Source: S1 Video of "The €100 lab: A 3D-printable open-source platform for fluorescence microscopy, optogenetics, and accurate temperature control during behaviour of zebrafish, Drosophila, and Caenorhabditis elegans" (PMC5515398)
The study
The authors build a low-cost, modular, 3D-printed microscope and behaviour platform (FlyPi) from a Raspberry Pi computer, its colour camera with an adjustable objective lens, and Arduino-controlled lighting and heating, and try it on small model animals.

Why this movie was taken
It belongs to the tests of basic light microscopy. One live zebrafish larva is filmed in transmission with the colour camera, in a single panel. There is no fluorescent marker; colours come from the illumination and the tissue itself. The text mentions the LED ring for lighting, while the figure legend says only room lighting, so the exact source is unclear. The larva's age, genotype and mounting are not given for this movie. The methods state that videos were recorded at 42 frames per second; whether the file plays in real time is not stated. The clock in the corner is hard to read, and there is no scale bar.

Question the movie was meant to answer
Can circulation in a living larva be followed with this low-cost camera, and if so, what moves, where, and in what pattern?

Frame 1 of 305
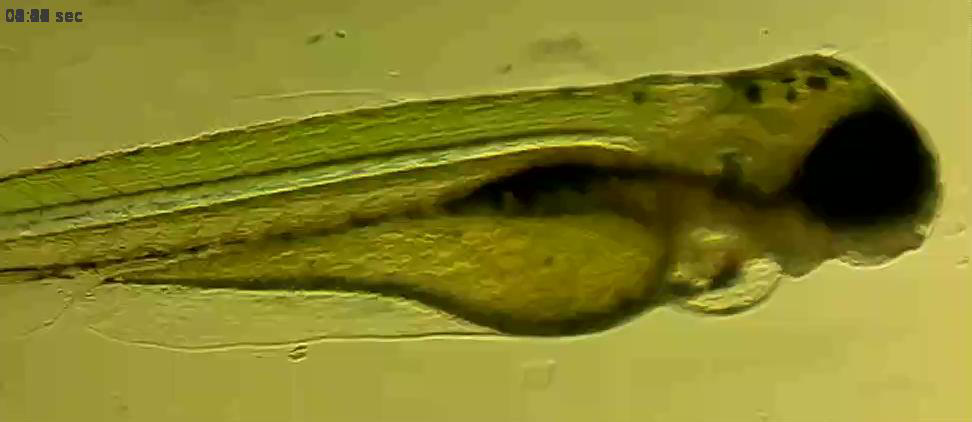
This zebrafish larva runs a closed circulation driven by a two-chambered heart, lying in the pericardial cavity between the yolk and the lower head. In zebrafish generally, blood returns to the atrium, passes into the ventricle and leaves through the bulbus arteriosus for the arch arteries. From there it supplies the head and runs down the dorsal aorta beneath the notochord, returning through the cardinal veins and over the yolk. Skin and muscle are thin enough to transmit light, so haemoglobin in the red cells and refraction at tissue edges provide the contrast, and the movie tests whether that suffices to follow heartbeat and flow without a label.

The larva lies on its side, probably at about three days: its eye is fully pigmented, melanophores dot the head and blanket the dorsal gut region, yet a large yolk with its tapering extension still feeds it and the jaw barely projects. The notochord runs as a clear rod between chevron-shaped muscle blocks. In the bulging, transparent pericardium, a dark reddish patch is probably blood held in a heart chamber. One frame cannot reveal the phase of the beat or whether blood is moving; the dark line under the trunk is largely melanophores, so flow must be judged from changes over time.

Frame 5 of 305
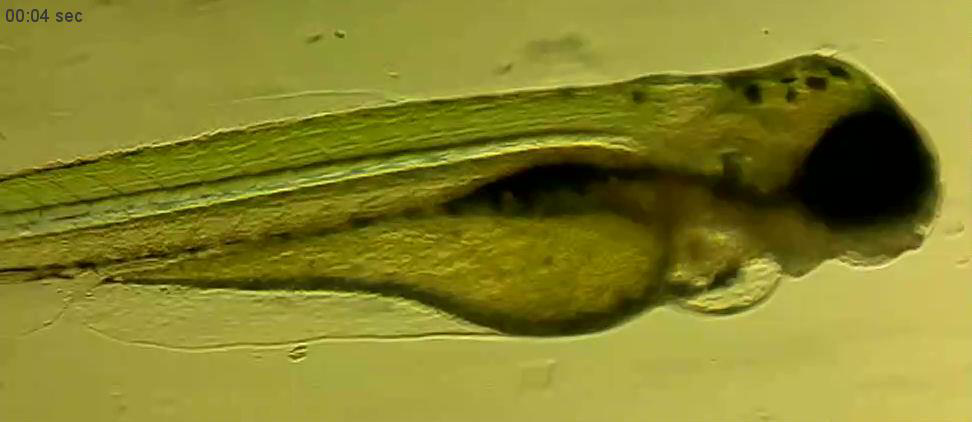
The heart is partway through a beat, with blood gathering in one chamber as the other loses it. Between the yolk and the front of the pericardium, the chamber nearest the yolk starts pale, then gains a brownish shadow that deepens over the last three frames. Meanwhile the reddish patch in the more forward, ventral part of the heart fades and shrinks. The body wall, yolk and eye stay still, so this is not body movement, and it supports the earlier reading of the patch as blood. From the usual larval anatomy, the yolk-side chamber is probably the atrium filling with venous blood while the ventricle ejects. Wall movement shifting blood through the light path could add to the shading.

The trunk circulation is moving too. In the broad vessel beneath the aorta, probably the posterior cardinal vein, fine dark texture travels toward the head by about one muscle segment per 15 frames, as venous blood returning to the heart should. Flow in the aorta cannot be read here, because these opening frames carry little fine detail. The counter gains one per frame; at 42 frames per second, the interval would span about 0.1 second.

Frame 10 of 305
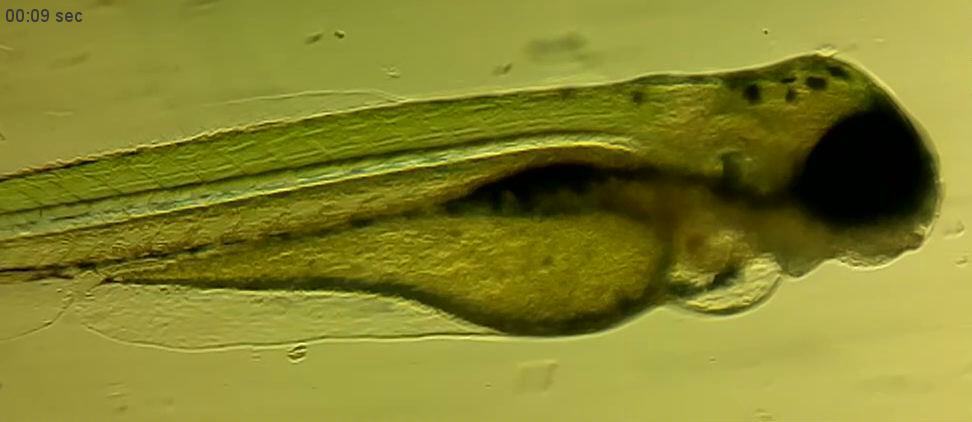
The heart is still in the phase when the yolk-side chamber, probably the atrium, takes in venous blood while the ventricle holds little. The brownish shadow in that chamber gathers into a denser reddish patch against the yolk, as expected if haemoglobin-filled cells are accumulating. The more ventral, forward chamber stays pale, and fine bright edges between the two shift slightly, probably as the heart wall changes shape. The dark marks beneath them barely change, so they are more likely pigment cells than blood.

The trunk vessels show where the last ejected blood is going. In the dorsal aorta, beneath the notochord, blood texture runs toward the tail and slows steadily, from roughly a fifth of a muscle segment per frame to under a twentieth, so a surge launched by the previous ventricular contraction is probably dying away. Beneath it the cardinal vein carries blood headward at a nearly even pace, feeding the atrium that is filling now. If these are consecutive frames at 42 per second, about 0.2 second has passed since the start. Blood has not yet visibly returned to the ventricle.

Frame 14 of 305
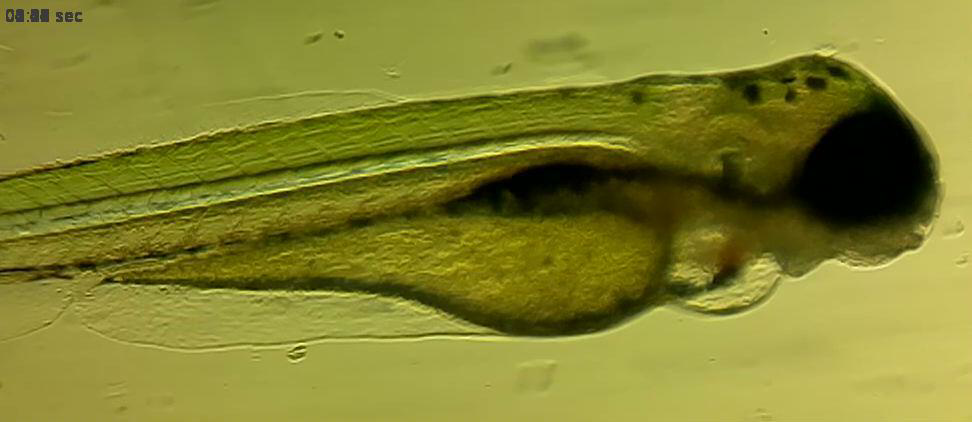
The atrium now empties into the ventricle. The reddish blood beside the yolk holds through the first two frames, then thins as a tint appears in the forward, ventral chamber. By the last frame the yolk-side chamber is pale and the ventral one is deep red just above the unmoving pigment cells. This opposite change supports naming the yolk-side chamber the atrium and the other the ventricle, and suggests that atrial contraction drives the filling. In zebrafish generally, the atrioventricular canal then limits backflow as the ventricle ejects; no valve is resolved here. The transfer takes about three frames, quicker than atrial filling.

In the trunk, blood in the dorsal aorta has slowed to a creep, about one fiftieth of a muscle segment per frame, while the cardinal vein keeps carrying blood headward. That fits a ventricle that is filling and has not yet ejected. The ventricle is full at the end of this interval but was already partly emptied at the start of the movie, so one cycle must be longer than 13 frames, or about 0.3 second at 42 frames per second.

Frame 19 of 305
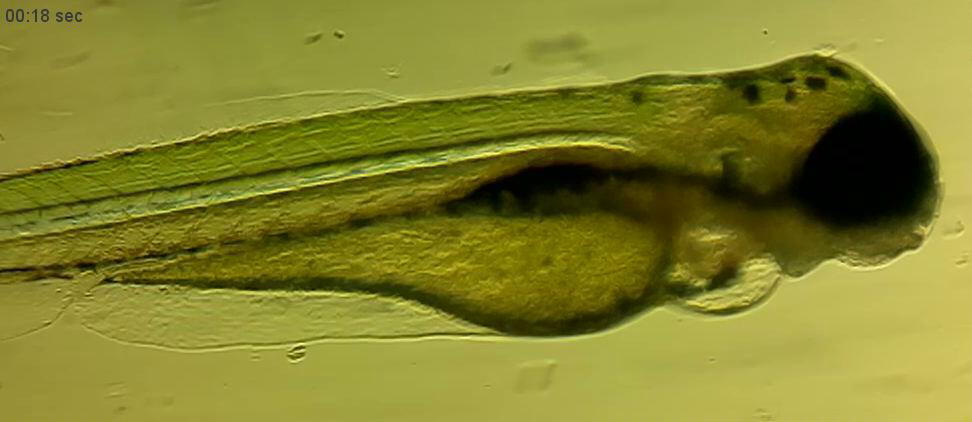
The ventricle now ejects its blood while the atrium begins to refill, repeating the sequence seen at the start. The ventricle keeps its deep red tint for the first two or three frames, then pales and shrinks back toward the fixed pigment cells over the last three. As it does, a brownish shadow returns to the clear atrial region beside the yolk.

The trunk supplies the other half of the evidence. Blood in the dorsal aorta is almost at rest while the ventricle is full, then accelerates toward the tail over the last three frames, to about a seventh of a muscle segment per frame, just as the ventricle loses its tint. Ventricular contraction therefore probably drives this surge, through an outflow tract and arch arteries hidden beneath the lower head. The cardinal vein below continues headward with no comparable jump. This second run of opposite changes in the two chambers makes a regular atrium-to-ventricle beat more secure. The counter is labelled in seconds but gains one per frame, so it probably counts frames; the rate depends on the assumed 42 frames per second.

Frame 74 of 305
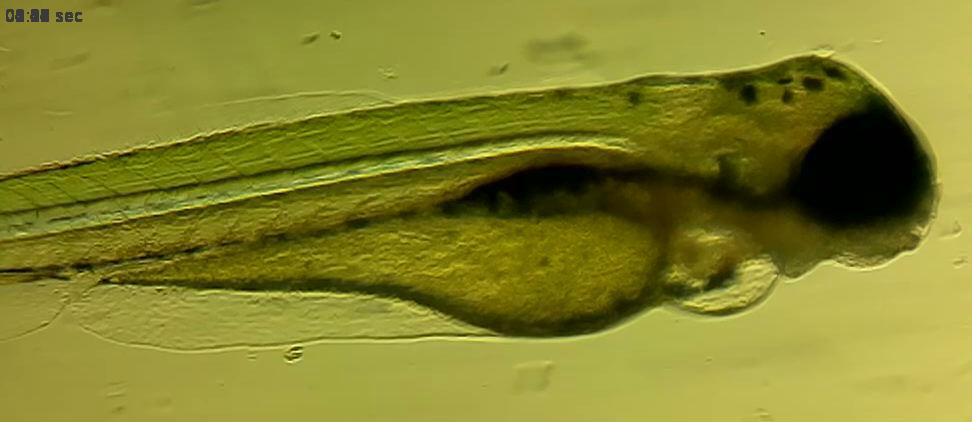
The heart keeps the same atrium-to-ventricle beat after three more cycles, so the pumping is steady. In the latest full cycle the atrium starts to redden while the ventricle is still losing its blood, then fills over roughly seven frames and holds. The tint crosses to the ventricle within about two to four frames, the ventricle turns deepest red, and it has faded by half about four frames after that. Slow filling followed by quick transfer fits venous return ended by a brisk atrial contraction. The full-ventricle state recurs every 18 frames, about 140 beats per minute at an assumed 42 frames per second, within the range given for zebrafish (120-180, PMC8533103).

Each beat sends one surge down the dorsal aorta, starting two to three frames after the ventricle is fullest; by the last frame another surge is running tailward. Between surges the aortic blood nearly stops. The cardinal vein flows headward throughout. Narrower vessels rise and fall between muscle segments: in one, blood travels from the aorta toward the back, and in the next one headward it descends, as expected of arterial and venous intersegmental vessels.

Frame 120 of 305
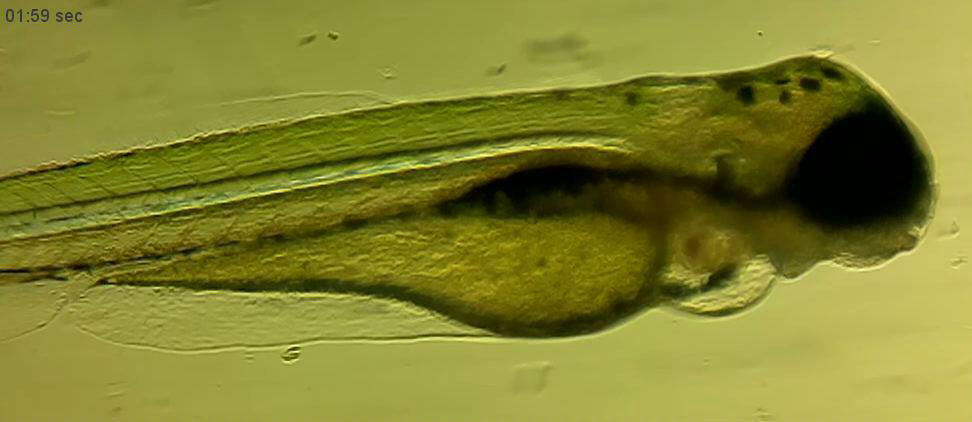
The heart is still beating in the same atrium-to-ventricle order, with no skipped beat. Blood fills the atrium against the yolk, spreads into the ventricle within about two frames, and is densest beside the fixed pigment cells at about five. The ventricle fades over the next four to five frames while the atrium is already regaining haemoglobin, so at the crossover both chambers are only lightly tinted. The atrium then deepens until the next transfer begins in the last frame. The closely matching atrial states are 18 frames apart, about 140 beats per minute at an assumed 42 frames per second.

The trunk follows the same clock. Blood in the dorsal aorta is nearly still as the ventricle fills, surges tailward at about a quarter of a muscle segment per frame as the ventricle empties, and slows again while the atrium fills. The cardinal vein never stops; its headward flow only swells and slackens by about a third. Stronger pulsation in the artery than in the vein was also predicted by a model of the zebrafish tail circulation (PMC10721208). The pericardium and yolk look unchanged.

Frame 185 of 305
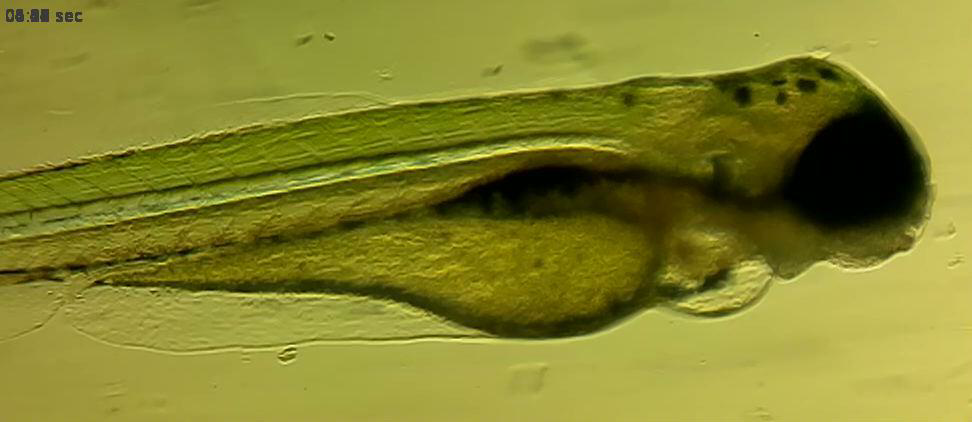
The heart completes more atrium-to-ventricle cycles with the rhythm unchanged. In the latest one the ventricle starts nearly clear and the atrium faintly tinted, then venous blood darkens the atrium beside the yolk over about five to seven frames. The tint crosses into the ventricle within two frames and is deepest about two frames later. The ventricle has nearly cleared by the last frame, while a brown shade is already back in the atrium. The atrium refills on the same side each time, which argues for one-way flow, although the valves are not visible. The atrium's full state recurs 54 frames after the matching state in the previous interval, which fits three 18-frame beats, or about 140 beats per minute at 42 frames per second.

Flow in the trunk is one-way too. Each ventricular emptying is followed by a tailward surge in the dorsal aorta, and the interval ends during one. The cardinal vein runs headward between and during surges. The aorta slows almost to rest before each surge but shows no clear reversal, which fits outflow that does not leak back into the relaxing ventricle.

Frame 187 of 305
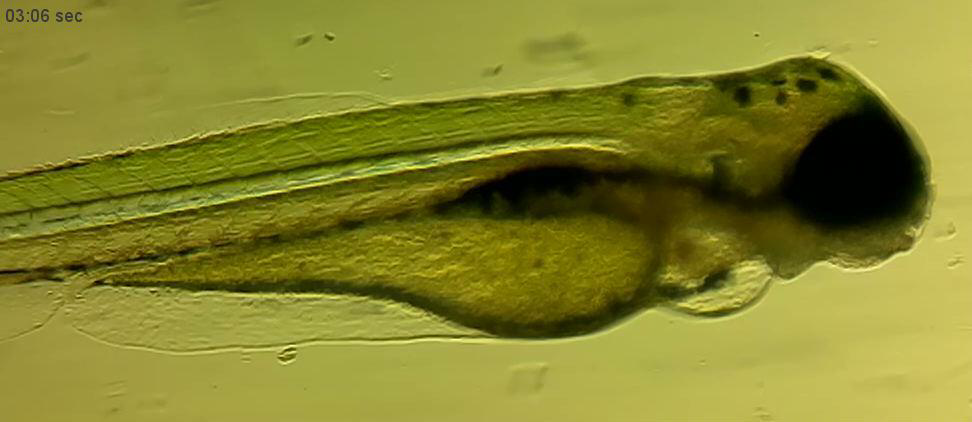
The heart has finished most of its ventricular ejection and is partway through refilling the atrium. The ventricle is nearly clear above the fixed pigment cells, while the reddish-brown patch in the atrium beside the yolk becomes a little better defined. The refilling fits venous blood entering the relaxed atrium, as in earlier cycles, but two frames (about 0.05 second at the assumed 42 per second) are too short to time it.

The supply for that filling is visible in the trunk: across these two frames blood in the cardinal vein moves headward by about an eighth of a muscle segment, its usual pace, and blood in a venous intersegmental vessel descends toward it. The aorta is near the end of its surge and moving too fast to match across the interruption in the middle frame. That frame brightens in the background and darkens in the eye together, so it is a camera change and not blood arriving in the head. The eye, jaw and body wall hold still.

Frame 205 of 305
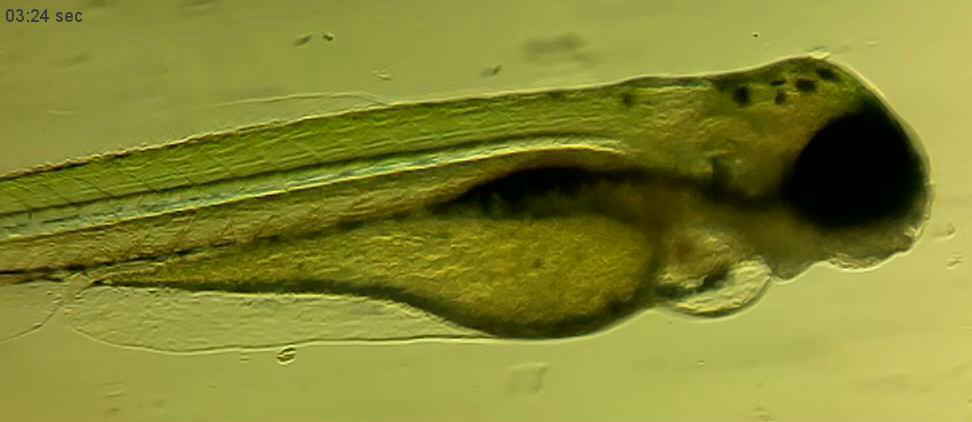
The heart completes one full beat and returns to the phase where it began. Venous blood deepens the atrial patch beside the yolk over the first three frames. By six frames the haemoglobin tint spans both chambers, and by nine the atrium is clear while the ventricle is deep red against the fixed pigment cells, as expected from atrial contraction. The ventricle then shrinks and pales over three to six frames, and the atrium darkens again to its starting state by frame 18. Because a brown shade returns to the atrium while the ventricle still holds blood, refilling overlaps ejection. The pericardial outline barely moves, which fits two chambers changing volume in opposite directions.

The aorta gives the arterial side of the same beat. Its tailward flow dies away during atrial filling, is almost stopped as the ventricle fills, and leaps again about three frames after the ventricle is deepest red. This delay fits ejection, not passive drift. The cardinal vein keeps flowing headward and is slowest near the time of ventricular fullness. The recurrence again gives about 140 beats per minute if recorded at 42 frames per second.

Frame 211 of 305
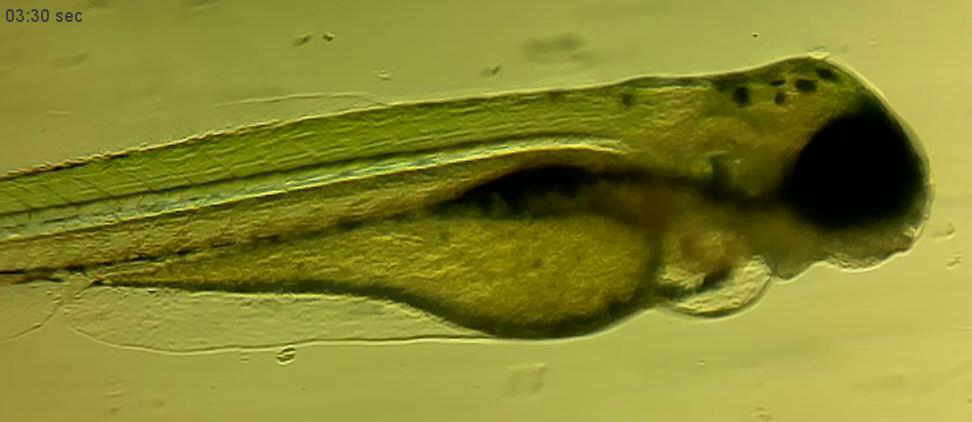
The heart moves from atrial filling to the start of atrial emptying. Over the first five frames haemoglobin-rich blood beside the yolk becomes denser and better defined, while the ventricle stays nearly clear. In the last frame a reddish-brown tint appears on the forward side, above the fixed pigment cells, although the yolk-side patch is still dark. Blood in both chambers at once suggests that atrial contraction has just begun pushing it through the atrioventricular canal, with the relaxed ventricle receiving it. The chambers may also overlap in this side view, so the exact boundary between them is uncertain.

In the dorsal aorta the surge from the last ejection dies away, from nearly a fifth of a muscle segment per frame to about one fiftieth, because the ventricle has no blood left to drive it. The cardinal vein stays brisk, at about one segment in 13 frames, so venous return continues after the arterial pulse has passed. The tint spanned both chambers at the same point in the previous beat, 18 frames earlier, which repeats the period at a second phase.

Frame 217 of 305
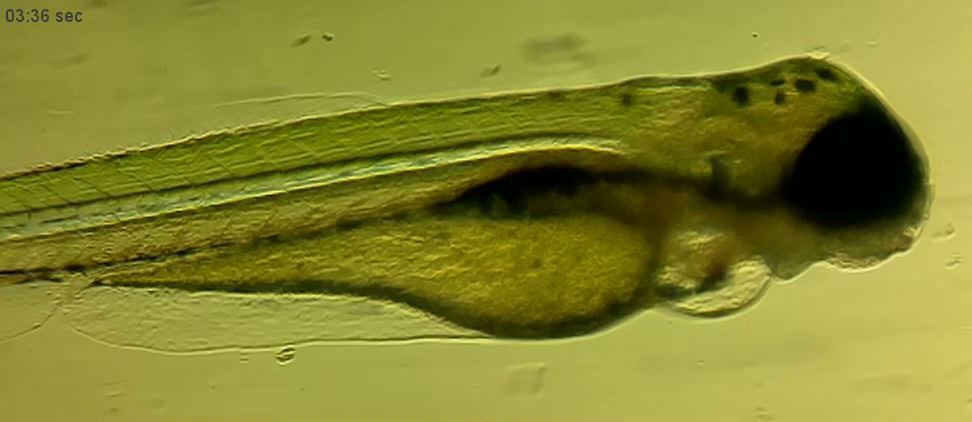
The atrium finishes emptying into the ventricle, and the ventricle then begins to eject. The reddish patch beside the yolk is still present one frame in, but has largely cleared by the second, as haemoglobin gathers on the forward side. The ventricle is deepest red at three to four frames, then its tint thins and shrinks toward the fixed pigment cells over the last two. This supports reading the tint that spanned both chambers in the last note as the start of atrial contraction. The short pause at peak colour probably spans the change from filling to ventricular contraction.

The aorta brackets that pause. Its blood is almost motionless through the transfer and the peak, then starts toward the tail in the last two frames as the ventricle pales. The cardinal vein is at its slowest here but still moves headward; with the atrium contracting and then empty, less room may be open to incoming blood for a moment, though that cause is a guess. A faint brown shade is returning to the atrium while the ventricle still holds blood. The deep-red state falls 18 frames after its match in the earlier beat.

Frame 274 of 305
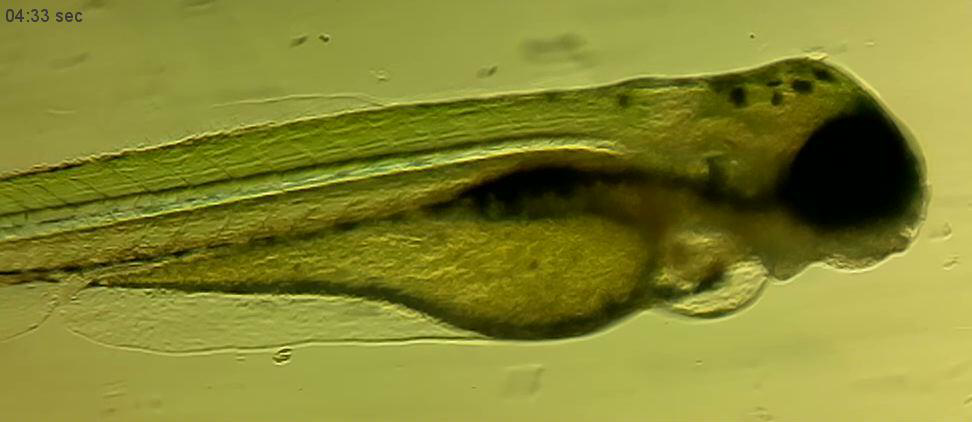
The heart keeps the same atrium-to-ventricle rhythm after about three more beats, with no lasting change in either chamber. In the latest beat the ventricle has nearly cleared at the start, and blood then builds up in the atrium beside the yolk over about seven to nine frames. Within about two frames more the haemoglobin tint reaches the ventricle, is deepest about two frames later, and then fades over the last five frames as the ventricle ejects. The ventricle holds less blood now than at the end of the previous interval because the heart is about three frames later in its beat, so this is not weaker filling. The deep-red state falls about 54 frames after its earlier match, or three 18-frame beats, so the rate is steady.

The trunk circulation is equally steady. The aorta nearly rests while the ventricle fills and is in full tailward surge by the last frame; the cardinal vein flows headward throughout at its earlier pace, so output and return show no sign of failing. The head shifts slightly, but so does the surrounding debris, so the larva has not moved itself.

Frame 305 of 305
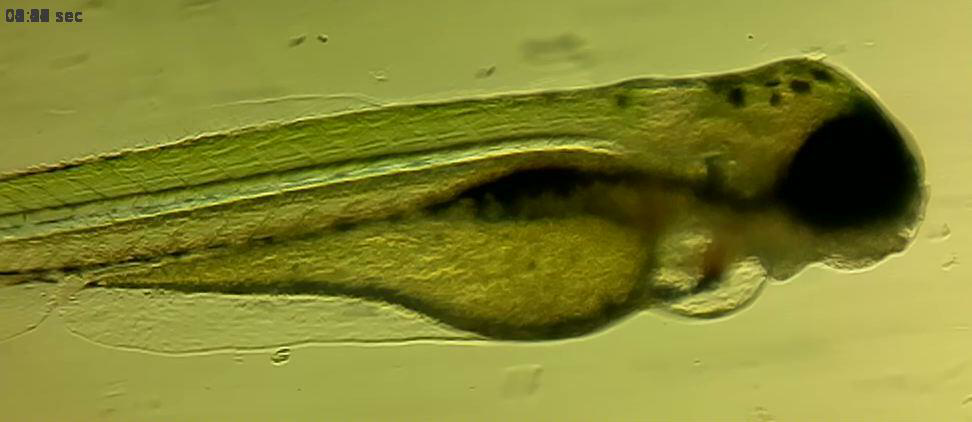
The heart ends the movie with its ventricle full, after one more complete atrium-to-ventricle beat at the same pace. The ventricle starts that beat deep red and loses its haemoglobin tint over about four frames by ejection. The atrium then darkens gradually beside the yolk for about ten frames as venous blood returns. Within about two frames most of that blood crosses to the ventricle, which is deep red at the last frame while the atrium is clear. The full-ventricle state returns after 18 frames, about 140 beats per minute if filmed at 42 per second, and ventricular colour at its peak is nearly the same from beat to beat.

Blood also completes its path through the trunk within this interval: the aorta surges tailward as the ventricle empties, slows as the atrium fills, and is almost at rest in the last frames, while the cardinal vein flows headward throughout. The unlabelled image therefore tracks circulation in the trunk vessels as well as between the chambers. Valves are not resolved, and the moving texture in the vessels cannot be split securely into single red cells.

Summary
The larval heart moves blood in one repeated sequence, and that blood can be followed into the trunk. Venous blood fills the atrium beside the yolk, atrial contraction pushes it into the ventricle, and the ventricle ejects it. Two to three frames after the ventricle is fullest, blood in the dorsal aorta surges toward the tail. It reaches about a quarter of a muscle segment per frame and nearly stops before the next beat. The posterior cardinal vein returns blood headward without stopping, at about one segment per 13 to 19 frames. Haemoglobin and moving cell texture show this without a label because the tissues transmit light.

Atrial filling takes about 7-10 frames, transfer about 2-4, and ventricular emptying about 4-8, overlapping with refilling. The ventricle is full near frames 15, 69, 123, 178, 196, 214, 268 and 304. The 17 transfers are 17.9 to 18.9 frames apart (mean 18.1), with none skipped. The clock reads one count per frame and rolls over at 60. At the assumed 42 frames per second, the movie spans about 7 seconds and the heart beats near 140 times per minute, within the published range of 120-180 (PMC8533103). The eye-edge kymograph shows slow drift, shared with debris, and no swimming; its one bright line is a single-frame camera change.

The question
The movie answers yes for the heart and trunk. Blood passes from atrium to ventricle (frames 10 to 19, 187 to 217, 274 to 305). Tissue just forward of the ventricle, probably the outflow tract, is reddest three to six frames after the ventricle is full, as expected of ejection. Blood then runs tailward in the aorta in pulses and headward in the cardinal vein in a smoother stream. Between them, some intersegmental vessels carry it up toward the back and others carry it down, linked by a dorsal vessel in which it creeps. In zebrafish generally, these vessels are about half arteries and half veins (PMC6294260). A thin stream over the upper yolk, probably a subintestinal vein, also moves headward. Valves and the arch arteries are not resolved, flow direction in the head was not established, and single red cells cannot be separated securely. Wall movement may add to the chamber tint, and absolute speeds depend on the unconfirmed frame rate and missing scale.

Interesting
First, the atrium begins refilling while the ventricle still holds blood. Ventricular contraction within a nearly constant pericardial outline might help draw blood into the atrium. I am sure of the overlap but unsure of the cause. Fast imaging of labelled myocardium and red cells, before and after opening the pericardium, would test this.

Second, the aorta nearly stops each beat while the cardinal vein changes speed by only about a third, peaking some four frames later. A tail-circulation model also predicts less pulsation in the vein than in the artery (PMC10721208). Small vessels and elastic walls may smooth the pulse. Tracking red cells through one arterial segment, its dorsal link and the next venous segment would test this.

Third, a small area at the dorsal front of the yolk is reddest from late atrial contraction to early ejection and palest in mid-filling. It could be venous blood held up near the atrial inlet, with moderate confidence because the change is faint and pigment lies nearby. A red-cell reporter such as gata1:dsRed would test it.

Fourth, the pericardium bulges throughout, yet the heart keeps its rhythm. This could be normal for a young larva or mild oedema; comparison with staged siblings would decide.

